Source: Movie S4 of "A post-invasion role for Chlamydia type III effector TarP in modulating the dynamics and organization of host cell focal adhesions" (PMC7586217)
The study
The authors ask how the bacterium Chlamydia trachomatis and its secreted effector protein TarP affect the focal adhesions, attachment and migration of host cells.

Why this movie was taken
It is part of a cell motility assay. Mouse embryonic fibroblasts, not infected, were electroporated to express LDVBD (TarP residues 829-1006, carrying the FAK- and vinculin-binding motifs) fused to mTurquoise2; controls received mTurquoise2 vector alone. Imaging began 22 h after electroporation, in a chamber slide at 37 °C. Single panel, grey DIC, one frame every 10 min for 10 h. mTurquoise2 fluorescence was recorded separately, at the last time point only. Coloured dots and lines are manual tracks, one colour per tracked cell, following the position of the nucleus. No scale bar or clock.

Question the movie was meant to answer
How do the tracked cells behave over 10 h, and how far and along what paths do their nuclei travel?

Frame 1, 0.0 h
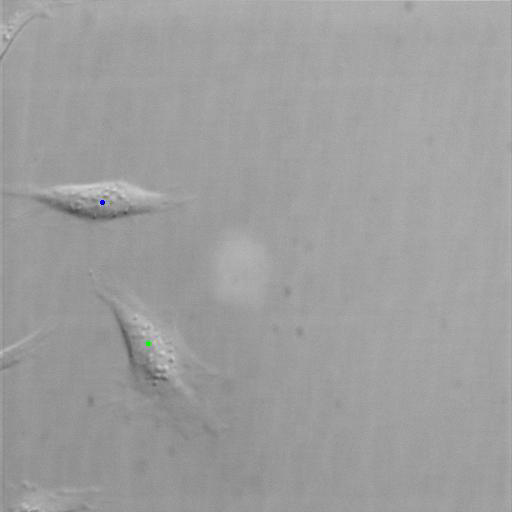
These mouse embryonic fibroblasts crawl by cycling adhesion: actin polymerisation pushes out a thin lamella, integrin-based focal adhesions grip the substrate beneath it, actomyosin pulls the nucleus and cell body forward, and the rear adhesions must let go. In fibroblasts generally, vinculin couples integrin-bound talin to actin and strengthens the grip, while FAK signalling drives adhesion turnover. TarP's LDVBD fragment carries motifs that bind both, so it could plausibly alter how firmly a cell holds on and how readily it releases. The direction is not obvious: in vitro, a TarP vinculin-binding site competes with talin for vinculin, which might loosen adhesions instead of strengthening them [PMC6001692]. The experiment tests this without infection, using nuclear displacement as the readout. The companion 10 h movie fits the vector-only control, so these are probably the LDVBD cells, although DIC cannot show expression in either one.

Both tracked cells are attached, spread and sparse, with open substrate on one side and few neighbours to restrict them. One is a spindle, thick around its granular centre and drawn into a thin process at each end, so it has no obvious front and is probably under tension between two anchored ends. The other looks polarised: a narrow tail at one end and a broad, thin, ragged lamella at the other suggest a front, with organelles or vesicles crowded around the nucleus. Each track is still a single point, so direction and speed are unknown.

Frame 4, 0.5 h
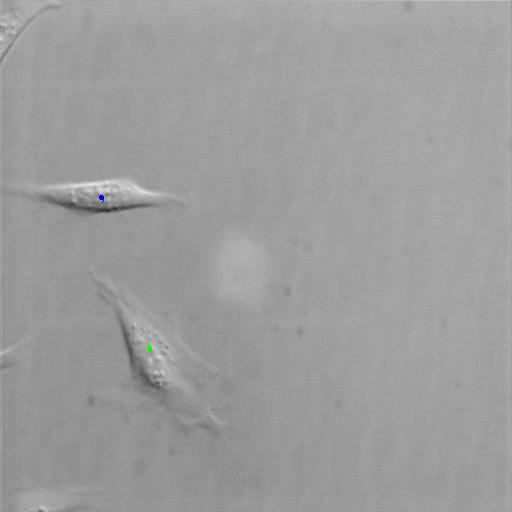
Both tracked cells are reshaping more than travelling: their nuclei have moved only a small fraction of a cell length, while untracked neighbours at the edges shift too, so the culture is active.

In the spindle cell, the nucleus drifts sideways, across the long axis, rather than toward either tip. The flank facing the other tracked cell draws in while the opposite flank holds, narrowing the body, and the process over open substrate shortens. Actomyosin contraction with loss of grip along that flank and tip would explain this. The opposite process stays extended, so the cell still has no clear leading end.

The polarised cell's nucleus edges toward its broad lamella, fitting the front I proposed, but the lamella does not advance: its margin pulls back slightly into a concave edge between corners, probably held at adhesions. The tail tip stays put. The nucleus is therefore shifting within an anchored cell, and half an hour is too short to call this migration or to attribute it to LDVBD.

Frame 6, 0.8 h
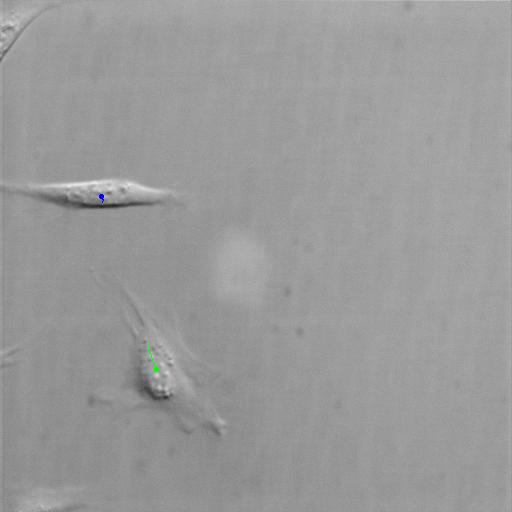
The polarised cell is now letting go at the rear: its nucleus and organelle-rich body move toward the broad lamella while the tail gives way. The nucleus creeps for the first ten minutes, then covers several times that distance in the next ten. Over the same interval the tail is drained into thin strands, with a faint remnant still marking the old tip. These are probably retraction fibres, membrane held at residual adhesions as the cytoplasm withdraws. Such a jump suggests that actomyosin tension built up until rear adhesions slipped or disassembled, though DIC shows neither directly.

The front margin hardly advances, although its outer corner thickens, so the body is catching up with an anchored lamella. This is the first real translocation step.

The spindle cell's nucleus barely moves. Its flank facing the polarised cell draws in a little further and its open-side process becomes shorter and blunter, but it remains anchored through the opposite process.

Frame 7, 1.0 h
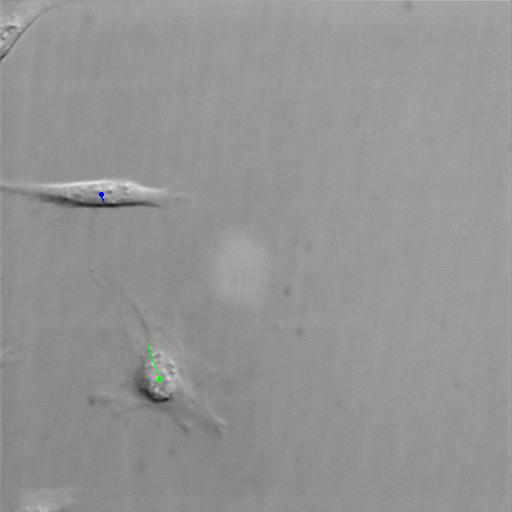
The polarised cell is rounding up as well as moving. Its organelle-rich body gathers from an elongated wedge into a compact, thicker oval, and the nucleus advances again, by about 60% of the previous jump. The lamella does not advance with it: its sheet looks thinner, its outer corner loses its recent thickening, and narrow strands still reach the old front corners and the tail. Cortical actomyosin is probably drawing cytoplasm inward from all sides while peripheral adhesions hold the membrane behind as retraction fibres. Contrast has also risen in other cells since the start, so some of the apparent thickening may be a focus change, but the shrinking outline is not.

That weakens my earlier reading of a clean translocation step, since part of the nuclear displacement may be contraction toward the remaining anchors. Wider adhesion loss or early mitotic rounding could produce the same shape; no chromosomes are resolved to decide.

The spindle cell's nucleus stays nearly in place. Its open-side end becomes squarer, with a faint projection beyond it, either new protrusion or membrane left during withdrawal.

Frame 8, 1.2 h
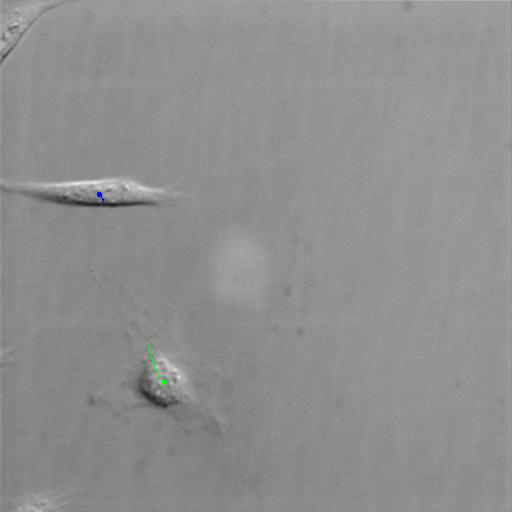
The polarised cell has largely given up its tail, and its body is being drawn toward one side of the front. The strand that ran from the body into the tail is gone as a distinct process, leaving only faint traces on the substrate, probably retraction fibres or membrane shed at old adhesions. The nucleus still advances, but the step is short and bends toward the outer front corner. With little rear resistance left, tension is probably now set mainly by the remaining front adhesions.

The body is no longer tightening into an oval: it widens and tapers into the sheet leading to that corner. This favours contraction after rear release over early mitotic rounding, without excluding it. The lamella still gains no clear ground, so the cell has shortened more than it has explored.

The spindle cell's nucleus shifts only slightly toward its anchored process. Its open-side end tapers again and the faint projection does not extend, giving no support for a new protrusion.

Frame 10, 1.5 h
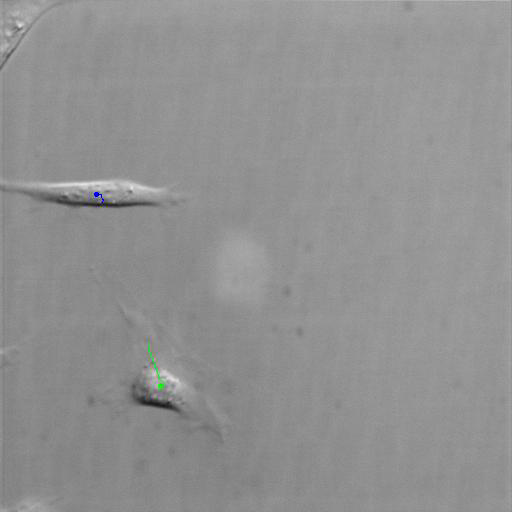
The polarised cell has stopped travelling and is respreading, partly back the way it came. A thin, pointed sheet appears along the old tail path by 1.3 h and lengthens by 1.5 h, while the old tail tip beyond it stays faint. This probably reflects actin-driven protrusion along membrane fibres and adhesion remnants left on the substrate, although cytoplasm refilling a residual tail could look the same. My earlier view that the tail had been given up was therefore too final.

The body is briefly round at 1.3 h, then flattens and tapers into a thicker wedge toward the outer front corner, which still anchors it. The strands to the opposite front corner fade. The nucleus makes only small steps and veers away from the outer corner, so its turn toward that corner did not persist. Renewed spreading makes mitotic rounding less likely.

The spindle cell's nucleus creeps slightly toward its anchored process. Its open-side fringe is clearer but gains little ground.

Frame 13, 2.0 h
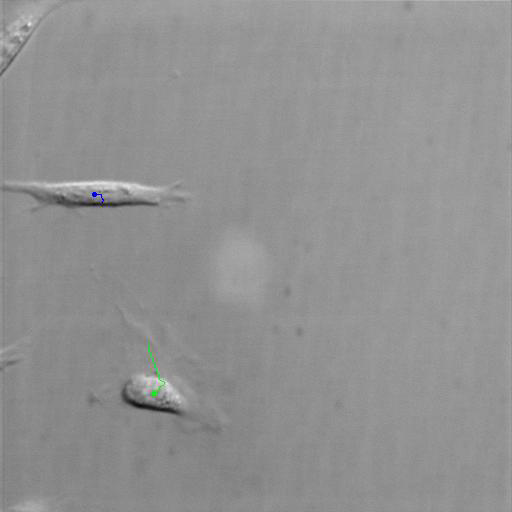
The polarised cell is contracting again instead of continuing to spread. Its wedge-shaped body gathers into a smooth, thick teardrop, mostly by 1.8 h, while the nucleus moves away from the outer front corner toward the opposite, old front corner, slowing by 2.0 h. The outer sheet still tethers it but shortens slightly at its tip. Residual adhesions on the other side, where faint strands reach the old corner, probably help pull the body across. The tail-side sheet forks briefly at 1.7 h but gains no lasting ground, so my respreading reading was premature; much of it may be retained membrane. Renewed rounding also reopens early mitosis as an alternative to adhesion loss.

The spindle cell is becoming more protrusive. Its open-side fringe separates into distinct fingers by 2.0 h, and small projections sharpen beside its anchored process, suggesting local actin-driven extension at both ends. Its nucleus barely creeps, consistent with no side yet winning.

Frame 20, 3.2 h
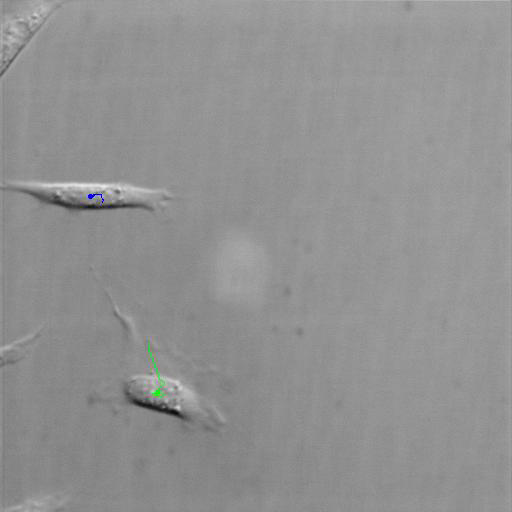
The polarised cell is testing its old tail path without moving onto it. The tail-side sheet shrinks to a faint remnant by 2.3 h, regrows by 2.7 h and reaches almost to the old tail tip at 2.8 h. By 3.2 h its far part has thinned to a thread, with material gathered nearer the body. Actin-driven extension along membrane left on the substrate, followed by adhesions too weak to hold it, would explain this cycle; so would cytoplasm flowing into and out of a retained tail. Its nucleus shifts toward the outer front corner and partly back, so path length grows with little net travel. The body lengthens and tapers into the anchored outer sheet, and with no full rounding or division, early mitosis now looks unlikely.

The spindle cell loses its earlier gains: its open-side fingers shorten and the projections beside its anchored process smooth out, as its nucleus creeps toward that process. Holding at one end while the other slips could produce this slow drift.

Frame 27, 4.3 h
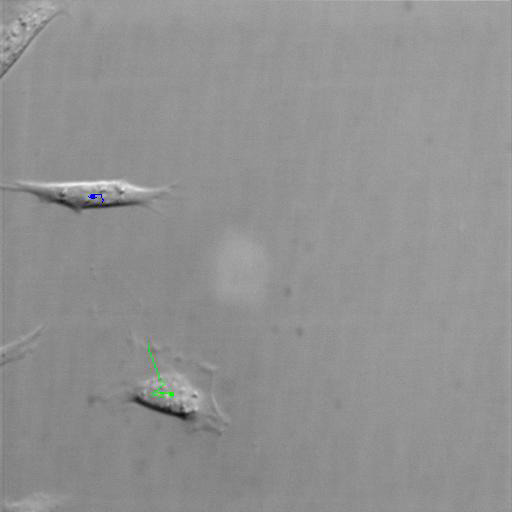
The polarised cell has shifted its effort from the old tail path to its outer side. The tail-side sheet withdraws by 3.5 h, leaving only a short faint remnant, as expected if its adhesions were too weak to bear load. A small process at the opposite old front corner sharpens at 3.7 h and then fades, another brief probe. By 4.3 h a thin sheet with a clear concave rim spans the outer front corner and a second point on that flank. Such a rim suggests contractile actin under tension between two adhesions. A faint trace already marked the second point, so the cell is probably refilling retained membrane rather than claiming new ground.

The nucleus moves toward this sheet, mainly after 3.5 h, and the body's trailing end follows: real but modest translocation, about a quarter of the body's length.

The spindle cell's nucleus reverses slightly and wavers, so its slow drift has stalled. Its open-side end forks, then tapers to a point, while a small spike sharpens on one flank.

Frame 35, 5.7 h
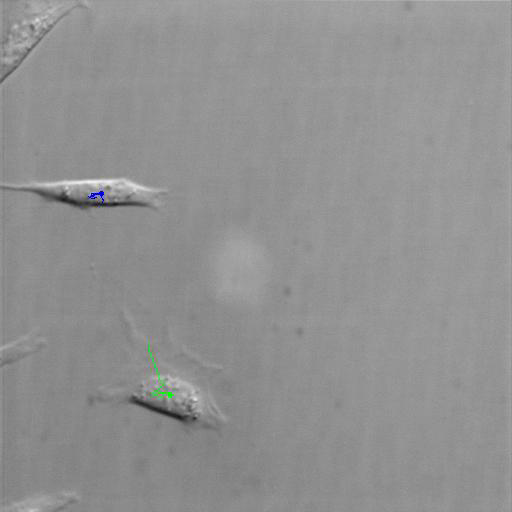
The polarised cell gives up its outer sheet and reaches back along its old tail path, yet its nucleus ends almost where it began, after a small excursion around 5.0 h, toward the flank between the two old front corners, that reverses. The concave rim loses its span after 4.5 h and folds back toward the body, while the outer corner itself holds; probably the second adhesion point could no longer bear the load. A bead sits at that point at 5.2 h. Tail-side processes then lengthen, mostly by 5.7 h, and the strands toward the opposite old front corner become clearer. Actin probably re-extends along retained membrane here, so competing sides cancel and protrusion yields no travel. The outward shift I read at 4.3 h as translocation has not continued.

The spindle cell's nucleus moves toward its open-side end, mainly between 5.0 and 5.2 h, undoing much of its earlier drift. The anchored process narrows to a strand and the flank spike smooths out, but the open-side end becomes shorter and blunter, so internal repositioning fits better than directed crawling.

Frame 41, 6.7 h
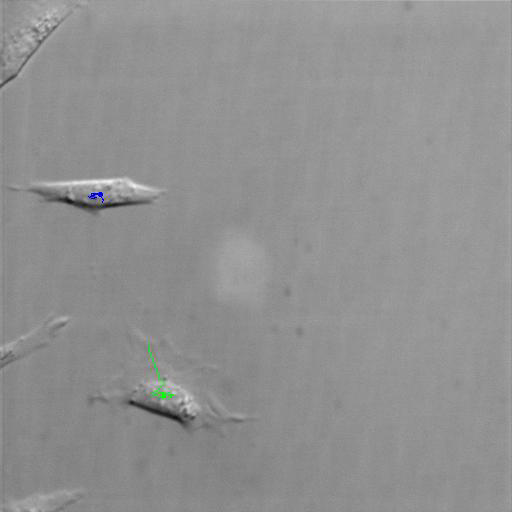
The spindle cell is losing the process that anchored it. This process still ran out of view at 6.5 h; by 6.7 h its thicker part has drawn back to a blunt taper, with a short thread beyond it, probably a retraction fibre at residual adhesions. The nucleus barely moves, so release has not yet produced a forward step like the polarised cell's early jump. The open-side end forks and lengthens until about 6.2 h, then folds back to a single point, gaining no ground, and the flank facing the polarised cell grows a small spike that broadens into a corner.

The polarised cell now probes beyond its outer front corner: from 6.3 h a slender process lengthens past the old margin, probably real actin-driven protrusion onto new substrate. Its tail-side strands shorten and thin meanwhile, so effort switches sides again. Its nucleus slips slightly inward, away from the new process, so protrusion remains uncoupled from translocation. An untracked neighbour advances its tip toward it, showing that extension can hold here.

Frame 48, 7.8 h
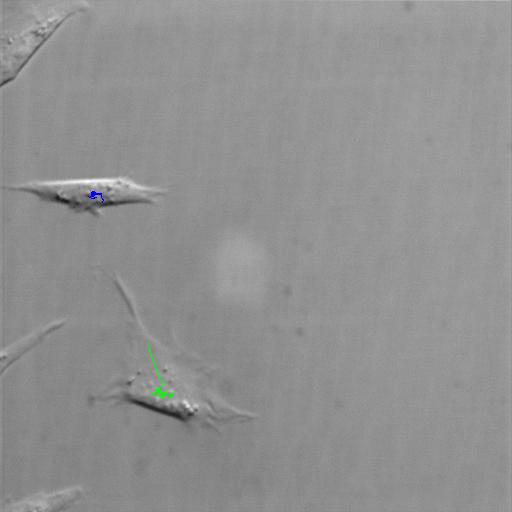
The polarised cell makes its strongest return yet toward its old tail, and this time the body partly follows. From 6.8 h a process lengthens quickly, drawing level with the old tail tip by 7.3 h and stopping there. It does not retrace the line followed at 2.8 h: it runs just beside it, close to the strand the tail left at 0.8–1.0 h, and only a faint thread reaches toward the old tip. Actin-driven extension along a second retained strand would explain both the route and the halt; cytoplasm refilling retained membrane, or fresh protrusion over ground the broad tail once covered, remains possible. The compact body flattens into a broad triangle, its granules spreading toward the process, as if contraction has relaxed and adhesion widened. The nucleus shifts only slightly that way, and by 7.8 h the process slims and its tip draws back, leaving a thread. The outer process still holds, so opposing anchors probably limit travel.

The spindle cell re-thickens its anchored process out of view, so I called its loss too early. Its nucleus slips back toward that process from about 7.2 h, undoing most of its earlier step toward the open side, as if this anchor had taken up load again. The flank corner facing the polarised cell extends small fingers. The untracked neighbour's tip narrows and slips back, weakening my claim that extension holds here.

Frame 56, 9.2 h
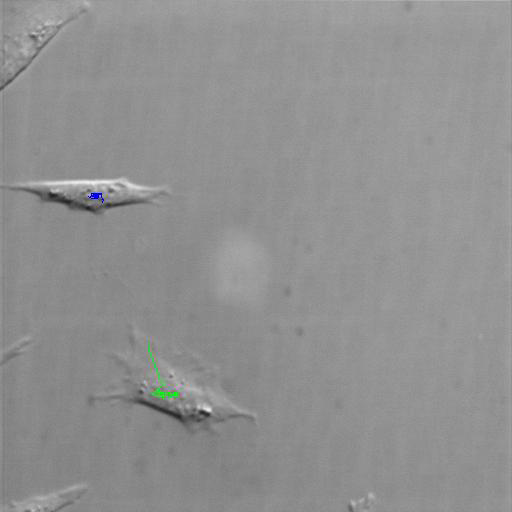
The polarised cell withdraws its return along the old tail path and shifts back toward its outer process. The tail-side process shortens by 8.0 h, thins to a thread by 8.5 h and is a short stub by 9.0 h, with a faint trace left on the substrate. Its tip adhesions were probably too weak to bear contraction. Meanwhile short spikes sprout between this stub and the opposite old front corner, so probing is divided among several small sites. The outer process gains no length, but its separate strands merge into a fuller tapering sheet. The nucleus stays put while the tail-side process is still being drawn in, then from 8.5 to 9.2 h moves toward the outer process about as far as it did by 4.3 h, reaching slightly new ground. Movement once the opposing process has given way is what balanced anchors would predict, but it is still far from sustained migration.

The spindle cell withdraws its flank fingers into a blunt bulge, while its nucleus only wavers. The untracked neighbour's tip collapses between 8.0 and 8.3 h into frayed fingers, so failed extension is not confined to the tracked cells.

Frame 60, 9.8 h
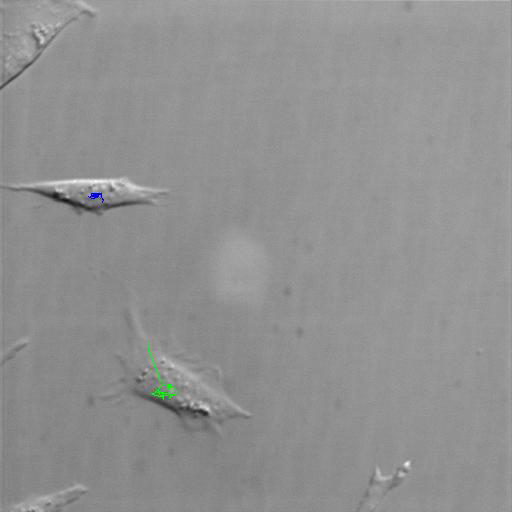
The polarised cell re-extends along its old tail path. The stub barely changes at 9.3 h, then lengthens, mainly between 9.5 and 9.7 h, into a firmer process, with a faint thread still running on toward the old tail tip. Actin growth along retained membrane, or cytoplasm refilling it, would fit. Meanwhile the outer process draws back slightly into a smooth wedge, and the nucleus moves a little toward the tail and inward, reversing part of its recent shift toward that anchor. Small spikes persist on other flanks.

The spindle cell's nucleus stays put. Near the end, both tracks are tight clusters, apart from the polarised cell's early jump: repeated probing with little net travel. In the companion movie that fits the vector-only control, tracked nuclei sweep through wide loops, so the confinement here is in the direction expected if LDVBD restrains migration. Strong or poorly coordinated adhesion could produce it, though two cells are too few to assign it.

Another untracked cell pushes a forked tip steadily into open substrate, so fast extension is possible here, although its body remains out of view.

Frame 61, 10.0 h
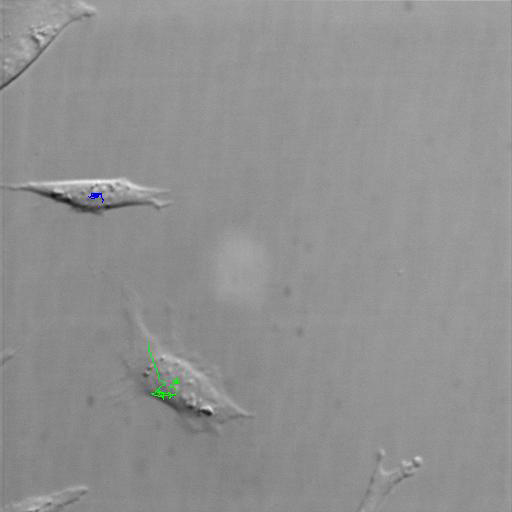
The polarised cell ends the recording still pulling several ways. Its tail-side process creeps a little further along the old path but becomes slimmer. The spikes toward the opposite old front corner lose definition and blend into a faint fringe, perhaps flattening into thin lamella or withdrawing to retraction fibres; a slight focus change could contribute. The nucleus takes a short step away from that side, out of its recent cluster, while the outer process holds, so the body is probably repositioning between its two main anchors.

The spindle cell's nucleus does not move, although its open-side end splits into a clearer fork with one blunt, foot-like tip.

The untracked forked cell keeps extending both prongs into open substrate. Over 10 h, the tracked nuclei therefore show one early displacement in the polarised cell and otherwise local wandering, against wide looping paths in the probable vector-only control. Adhesions that resist release could explain this and would fit an LDVBD effect, but two cells per movie, with expression not visible in DIC, illustrate that effect without establishing it.

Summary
Fibroblasts crawl when actin-driven protrusion, integrin adhesion, actomyosin contraction and rear release are coordinated. FAK and vinculin help set adhesion turnover and strength. In this movie, probably of LDVBD-expressing cells, the parts of that cycle were visible but rarely produced travel.

The polarised cell's rear gave way at about 0.7–0.8 h. Its nucleus jumped toward the lamella, but the front hardly advanced, so the cell mostly shortened onto its remaining anchors. It stayed compact for several hours, probing its old tail path (about 2.8 h, 7.3 h and after 9.5 h) and its outer side (about 4.3 h, then from 6.3 h). Most extensions shrank back; the outer process lasted. The cell respread without dividing, and from about 7 h it was flatter and held between opposing processes.

The spindle cell stayed stretched between its two ends. Its open-side tip forked and blunted repeatedly, and flank projections came and went, while its nucleus barely moved. Competing, poorly released adhesions probably explain both behaviours, though DIC shows no adhesions directly. Weak force transmission is an alternative, because a TarP vinculin-binding site can displace vinculin from talin in vitro [PMC6001692].

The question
Both tracked cells stay attached and keep changing shape, but neither migrates persistently. The polarised cell's nucleus makes one fairly straight run, mostly complete by 1.2 h, then wanders locally, with a shift toward the outer process at 8.5–9.2 h that partly reverses and a short final step. Its net displacement is roughly a fifth to a quarter of the cell's starting length, and its path is several times longer, partly from small tracking steps. The spindle cell's nucleus shifts sideways, then drifts toward its anchored process, returns and drifts back again, ending within about 5% of its visible length from its start. The frames at 0.0, 1.2, 3.2 and 10.0 h show this.

The companion 10 h movie fits the vector-only control by its order in the set and its behaviour: its two nuclei range over spans about two and four times that of the polarised nucleus here, and at least eight times that of the spindle's. The movie answers the descriptive question clearly in relative terms, and the contrast is in the direction of inhibited motility. It remains partial: there is no scale bar, only two cells are tracked in each movie, and expression is not visible in DIC.

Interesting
1. The polarised cell repeatedly re-extends toward its old tail, stopping at or short of the level of the old tip. The 2.8 h process retraces the original tail; the 7.3 h one runs just beside it, near a strand left at 0.8–1.0 h. Retraction fibres and adhesion remnants may guide it, or retained membrane may refill. I am confident of the repetition, not the mechanism. Membrane and paxillin reporters, with TIRF imaging, could separate these.

2. Protrusion is uncoupled from nuclear movement: the outer process grows after 6.3 h while the nucleus slips inward, and the nucleus moves toward it only after 8.5 h, when the tail-side process has thinned to a thread. Opposing anchors may balance the forces, or the link from adhesions to the nucleus may be weak; the delayed move favours the first. I am fairly confident of the mismatch in this one cell. Traction force microscopy, laser cutting of one process, and comparison of vector, LDVBD and binding-motif mutants would test it.

3. The polarised cell rounds and respreads without dividing. Tension released with the tail may have triggered global contraction, followed by adhesion rebuilding. I am fairly sure this is not mitosis: a dividing cell in the companion movie becomes a fully round ball before splitting, and this one never does. A chromatin marker would check that, and a myosin light-chain reporter with low-dose blebbistatin would test contraction.

